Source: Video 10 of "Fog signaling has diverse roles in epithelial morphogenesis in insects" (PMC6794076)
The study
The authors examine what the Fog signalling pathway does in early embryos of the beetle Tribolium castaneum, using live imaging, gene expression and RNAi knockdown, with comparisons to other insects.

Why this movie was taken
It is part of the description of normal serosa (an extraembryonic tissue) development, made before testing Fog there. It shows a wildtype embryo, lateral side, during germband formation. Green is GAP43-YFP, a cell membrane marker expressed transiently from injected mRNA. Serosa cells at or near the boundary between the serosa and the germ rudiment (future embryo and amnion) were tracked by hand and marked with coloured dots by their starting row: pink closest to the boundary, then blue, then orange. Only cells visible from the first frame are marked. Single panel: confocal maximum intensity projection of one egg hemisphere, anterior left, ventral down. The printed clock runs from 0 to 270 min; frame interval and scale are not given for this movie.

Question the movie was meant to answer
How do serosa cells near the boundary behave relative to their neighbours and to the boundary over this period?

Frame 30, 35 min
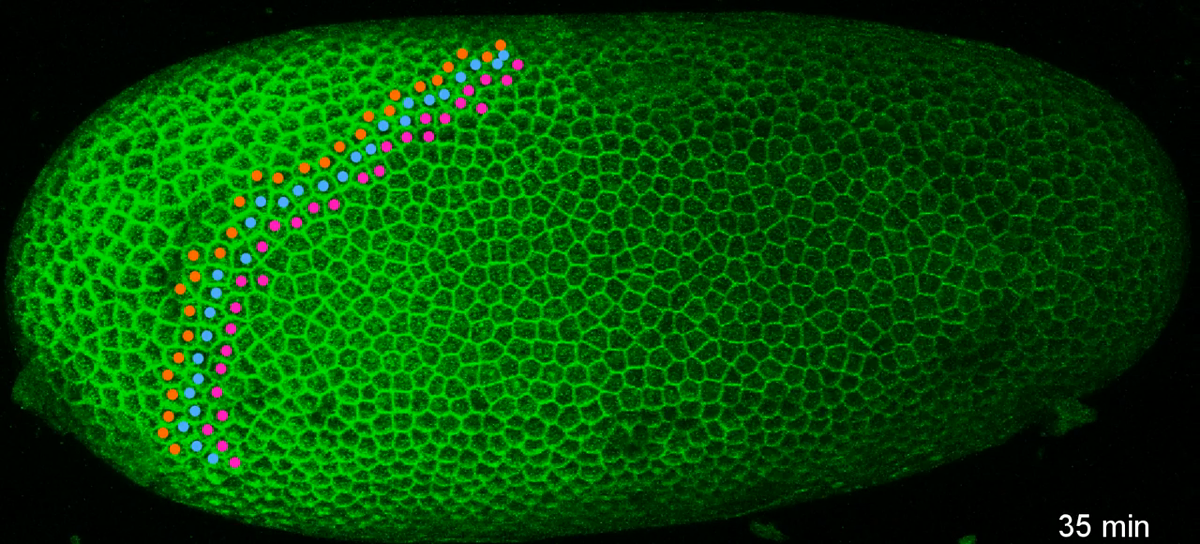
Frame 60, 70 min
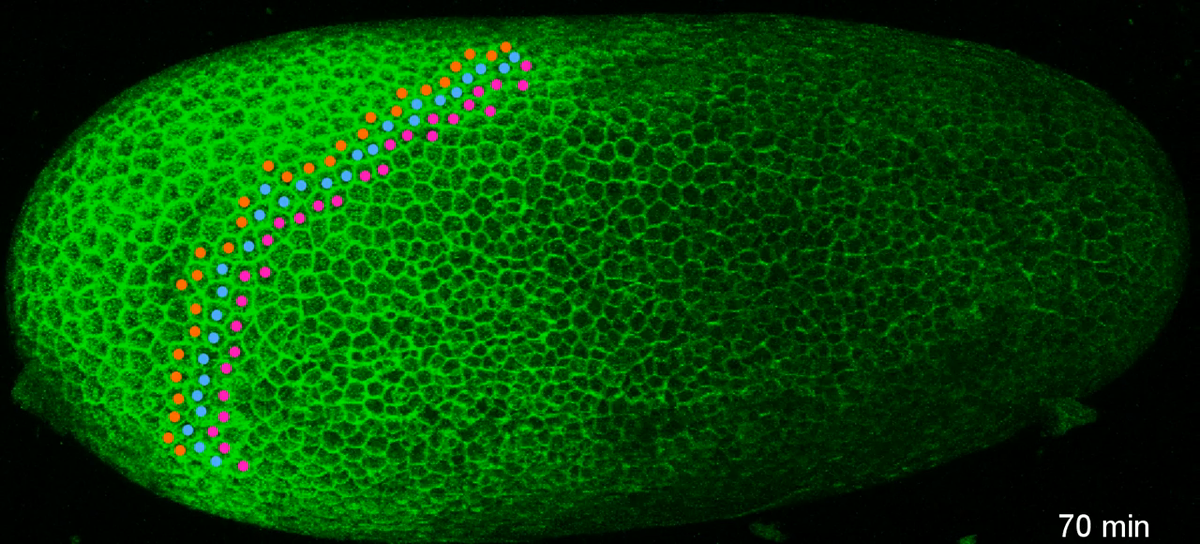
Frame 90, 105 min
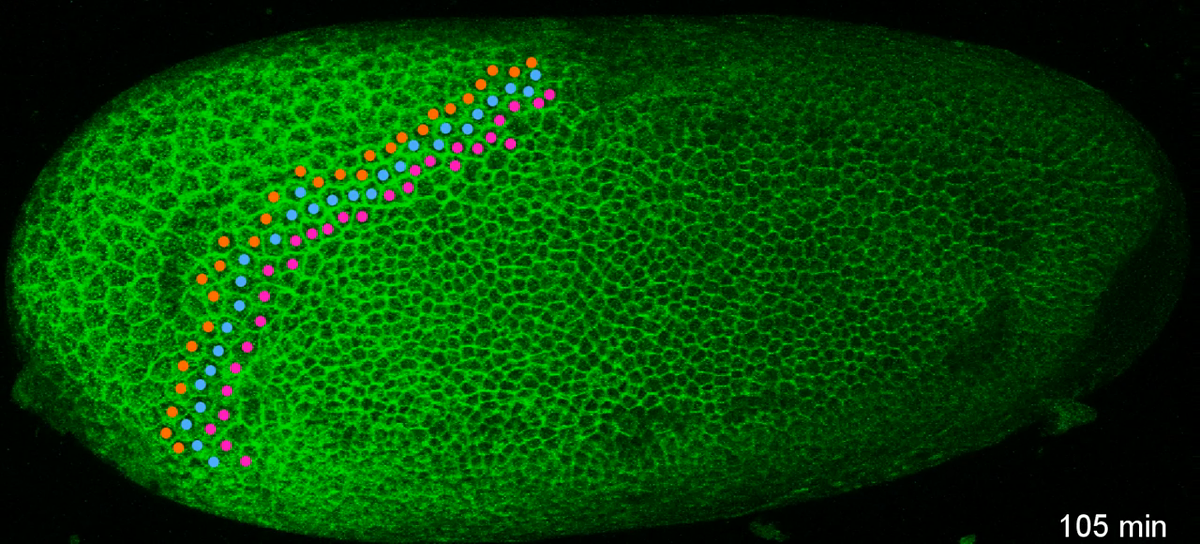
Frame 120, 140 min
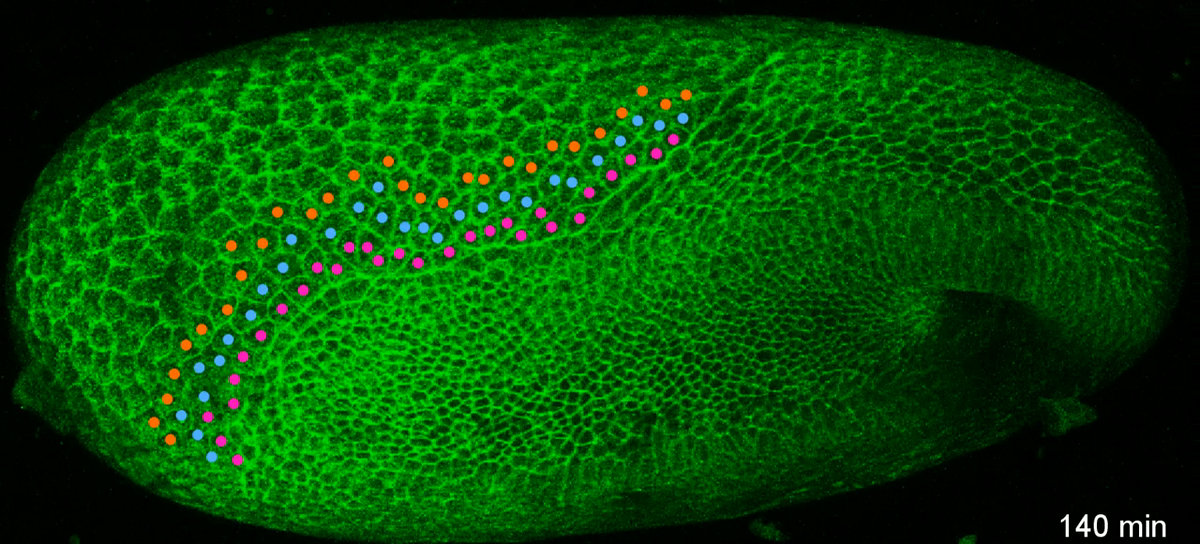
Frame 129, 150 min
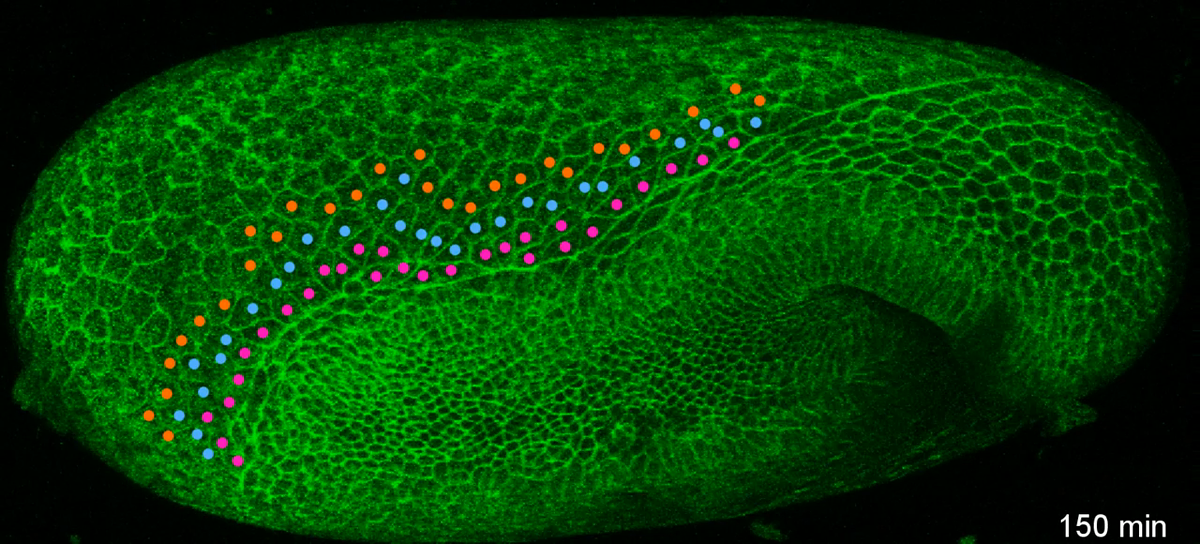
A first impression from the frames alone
A second-row serosa cell is squeezed out of its row before any edge cell clearly leaves. Seen: at 0 min one second-row cell sits between two row-mates, which are about two cell spacings apart. From about 50 min it tilts backward. By about 75 min its former flankers have nearly closed up, and by 100-120 min they sit at ordinary neighbour spacing with the cell behind them. The first clear edge-row stacking, in front of this cell, comes only at about 140-150 min. The notes say rows keep their order in this period. Background knowledge: the usual account is that an actomyosin rim evicts edge cells while cells further back keep their neighbours. Inference: intercalation here may start one row inside the serosa, through local compression at the bend or tissue-wide convergence, so the rim cable may not be its only trigger. The dots are hand-placed centres, so loss of contact is inferred from spacing.

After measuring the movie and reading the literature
An inner-row serosa cell is squeezed out early
In one beetle embryo, one cell in the second row of the spreading outer membrane loses its edge-row neighbour and the cells beside it join, over an hour before the edge cell in front of it leaves the edge; the paper already reports that cells behind the edge swap neighbours at all stages.

What could not be tested comes first: no myosin, tension or tissue strain is visible in these movies, so the cause is open, and the order of inner and edge exchange repeated in only 1 of 2 other wildtype embryos.

The serosa spreads from the anterior over the egg, and cells near its edge change neighbours. The first reader saw one second-row cell at the bend of the boundary pushed back before edge cells clearly left.

That event is real, in one quartet of cells. I used the distinct images at about 5-min steps and segmented membranes around the authors' dots. The cell (b14) begins in contact with the edge cell in front (p16). The junction shrinks from 17 px to zero by about 50 min, with one flicker at 60. Its two row-mates, apart for the first 45 min, share a 10 px junction at 65 min and 37 px at 140 min. Three other smoothing settings agree, and the meeting point is visible by eye. The edge cell p16 keeps 19-27 px of rim-side contact to 105 min and lifts off the rim at about 125-140 min. In this column the inner exchange leads by over an hour.

The wider reading is weak. The lost junction is half the edge cell's. Other contacts in rows one to three change just as early. Edge cells are not still: p19 loses over half its rim-side contact by 60 min, p14 by 95 min, and p17 nearly all by 115-120 min in the segmentation, although it still meets the rim by eye. In Video 13 the first three author-marked exchanges lie on the inner side of the band. In Video 11 an edge-row exchange seems as early as an inner one, and enlargement did not settle it. Boundary myosin is reported soon after spreading starts, so an early role for the rim remains possible.

The source paper already says that intercalation occurs away from the boundary during all stages, naming orange and pale blue cells of this lateral movie. Figure 8 draws the displaced blue cell behind the arrowhead for departing edge cells. A later study describes a fluid zone near the edge and cable-driven eviction. Left as new is only the time order in a single column. I judge it an ordinary example of a reported behaviour.

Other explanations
1. The rim cable drives it, with row 2 displaced as edge cells are drawn together. For: the lost junction abuts an edge cell; myosin at this boundary begins shortly after epiboly starts (PMC7645651); p19 shortens its rim contact by 60 min, and p14 and p17 later. Against: p16, directly in front, keeps 19-27 px rim contact to 105 min; third-row contacts change too. About 20%.
2. The inner exchange sets off the later eviction of p16. For: same column, right order. Against: 1 case, gap over an hour, Video 11 does not show the order. About 7%.
3. Dot error or projection artefact. For: hand-placed dots, maximum projection. Against: visible membranes, smooth tracks, and Figure 8 outlines that agree. About 3%.

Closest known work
Nearest: PMC6794076 (source, opened): same movie, same behaviour, same cell drawn in Figure 8; leaves only the time order in this one column. PMC7645651 (opened, passages): frequent neighbour exchange near the serosa edge, edge cells evicted in an order matching myosin, dorsal cells not rearranging; differs in covering mainly window stages and giving no row-by-row timing in the passages read. PMC6047830 (opened, passages): embryo-side intercalation, not serosa rows. PMC13139408 (zebrafish enveloping layer rearrangement; listing only, not opened).

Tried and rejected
Repeated frames: only distinct images used for timing. Dot misassignment: tracks smooth, membranes agree. Segmentation setting: three other sigmas agree for the inner exchange; the edge contact p17-p15 fails at the coarsest. 'First exchange of all': rejected, others are as early. 'No edge change before 140 min': rejected, p19, p14 and p17 shorten rim contact earlier. General inner-first rule: not established (1 of 2). Automatic event list after 140 min and far dorsally: rejected, tracks lost.

